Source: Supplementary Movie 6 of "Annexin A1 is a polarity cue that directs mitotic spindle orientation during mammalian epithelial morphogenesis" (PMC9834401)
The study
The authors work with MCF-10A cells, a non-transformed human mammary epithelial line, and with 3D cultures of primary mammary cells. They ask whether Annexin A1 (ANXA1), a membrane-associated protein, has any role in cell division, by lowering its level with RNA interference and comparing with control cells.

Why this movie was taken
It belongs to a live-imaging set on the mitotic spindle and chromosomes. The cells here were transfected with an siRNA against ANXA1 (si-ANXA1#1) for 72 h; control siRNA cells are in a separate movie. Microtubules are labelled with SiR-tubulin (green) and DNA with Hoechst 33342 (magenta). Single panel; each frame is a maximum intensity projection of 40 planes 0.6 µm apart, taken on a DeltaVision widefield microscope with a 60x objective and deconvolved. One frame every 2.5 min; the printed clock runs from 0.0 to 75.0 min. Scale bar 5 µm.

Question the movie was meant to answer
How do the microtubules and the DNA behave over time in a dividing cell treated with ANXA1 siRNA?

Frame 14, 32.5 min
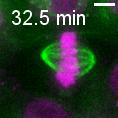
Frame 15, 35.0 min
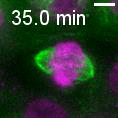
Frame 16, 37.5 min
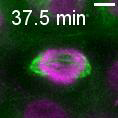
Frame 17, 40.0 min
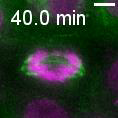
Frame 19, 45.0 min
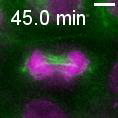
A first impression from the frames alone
Sister chromatin forms a hollow ring, then a U, and stays joined along one flank for about 10 min. Seen: from 35.0 min chromatin spreads toward both poles. At 37.5 min it forms an oval with a dim centre, the upper flank opens by 40.0-42.5 min, and a thick lower band lasts until it thins at 45.0 min. Two discs tilted in depth should overlap most, and look brightest, at the centre. Here the centre is dimmest and the edge carries the link, so simple tilt fits poorly unless each disc is a hollow rosette. Inference: peripheral bridges, lagging chromatids or very long trailing arms. The notes report that one control cell parted cleanly within 2.5 min. Whether ANXA1 loss is the cause cannot be told from one cell.

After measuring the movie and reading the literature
Separating chromosomes stay tied along one side
In one ANXA1-depleted breast cell, of four cells seen dividing in two, the chromosome sets part as a ring and then a U, appearing joined by a thick band for about 10 minutes and ending up close together; the paper already shows this same cell with arrowheads as an example of chromosome bridges.

The two tests that would settle this, an unprojected z-stack and centromere or bridge markers, cannot be run on this movie. What follows is about shape in projection, in one cell.

At anaphase two chromosome sets should part as clean plates and be carried far apart. In this si-ANXA1 cell the DNA widens into a disc at 35.0 min, becomes a dim-centred oval at 37.5, opens on one side into a U at 40.0-42.5, holds a thinning band at 45.0 and forms two masses at 47.5. At 40.0 and 42.5 one side of the link stays at 0.81-0.83 of bright chromatin while the other falls to 0.36-0.44. The signal is not saturated and no frame is repeated.

The lasting one-sided link is in 1 of 4 bipolar anaphases: 1 of 2 knockdown, 0 of 2 control. In the other three the two sides never differ by more than 0.07, and the sets are parting or clear within one frame interval. Two more knockdown movies cannot be tested. A Fig. 2 still shows a ring-like oval in another knockdown cell, without its duration.

Several results narrow the claim. The clear ring lasts one frame. The one-sidedness is strong in two. At an equal distance, about 6.6 um, a control is still joined at 0.55, so the short separation here, about 8 um against 20-21 um, explains part of the persistence. The first reader's objection to overlap is wrong for maximum projections, and 6 of 108 bridge-free model shapes gave a U. This cell also reached anaphase in about 22.5 min, with no visible delay. I favour entangled or lagging sister arms (about 65%), with trailing arms on a poorly elongating spindle as the main rival.

The paper already reports it. Fig. 4a shows this cell with arrowheads on the ring at 40 min and the band at 45 min, and Fig. 4e counts chromosome bridges. The supplementary legends list no other figure of this live experiment. The opening order, link duration and short separation are not in the passages read.

Cause is untested. A related Hoechst-based dye with light gives bulky bridges, blocked elongation and normal mitotic duration in other human cells, a close match in kind. Both arms here had Hoechst, but this cell was imaged with 40 planes and control Movie 5 with 30. The finding is real, ordinary in kind, and already in print.

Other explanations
1) Long trailing arms or curved sets with primary failure of spindle elongation: for, short separation, control joined at the same distance, and 6 of 108 arm-free model settings gave a U, all curved and/or V-angled (52 of 108 with an added arm); against, the distance-matched control frame shows no one-sided link (difference 0.02). That is one frame; the other cells jump past this distance between frames. About 22%. 2) Two fully separate sets overlapping in projection: the first reader's objection fails, since a maximum projection does not add. Flat parallel solid discs gave no U in the model, but curved or V-angled sets did, and the paper reports z-oscillating spindles in about 82% of knockdown metaphases and tilted fixed spindles (Supplementary Fig. 3). About 10%. 3) Unresolved or compression artefact: about 3%. Separate upstream question, dye plus light: Hoechst 100 ng/ml, 40 planes per time point here versus 30 in control Movie 5. SiR-DNA with light gives bulky bridges and blocked elongation at normal mitotic duration. Not tested here; about 30-35% that it contributes importantly. Against: paper's control arm had the same dyes with about 12% abnormal mitoses, though matched light dose is not shown.

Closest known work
PMC9834401 (source, opened): same cell and feature, named chromosome bridges. Nearest outside paper: PMC10509460 (opened, Results through the spindle-elongation section and start of the centromere section): SiR-DNA with light gives severe bridges, a large amount of chromatin connecting segregating chromatids, slower spindle elongation (RPE-1 0.44 versus 1.64 um/min) and unchanged mitotic duration; same combination, but a different dye, wavelength and cell lines, and no ANXA1 knockdown. PMC4718638 (opened, passages): bridges in human mammary epithelial cells keep kinetochore-microtubule attachment; spindles there reach 24.5 um, unlike the short separation here. Abstracts only: PMC1820851 (cohesin loss, asynchronous separation), PMC2525683 and PMC11830093 (topoisomerase II and non-disjunction or bridges). Left as new: only the one-sided opening order and its timing in a single cell.

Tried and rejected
Saturation and repeated frames excluded. Compression blocks exist but are too weak to make the band. The toy model (216 settings) does not prove a bridge: 6 of 108 arm-free settings gave a U. A bridge in telophase could not be shown. A delay before anaphase was not evident: breakdown by about 12.5 min and anaphase at 35.0, roughly 22.5 min by eye, below the paper's control mean of 38.56 min, which goes against this cell showing slowed progression. Automatic pole positions before 42.5 min were unstable and unused. In frames before anaphase the distance in a check only splits one plate in two and is not a separation. Short separation is only partly shared: the other knockdown cell reached 11.2 um against 17-21 um in the two controls, but through different lines and viewing angles, so no group claim is made.

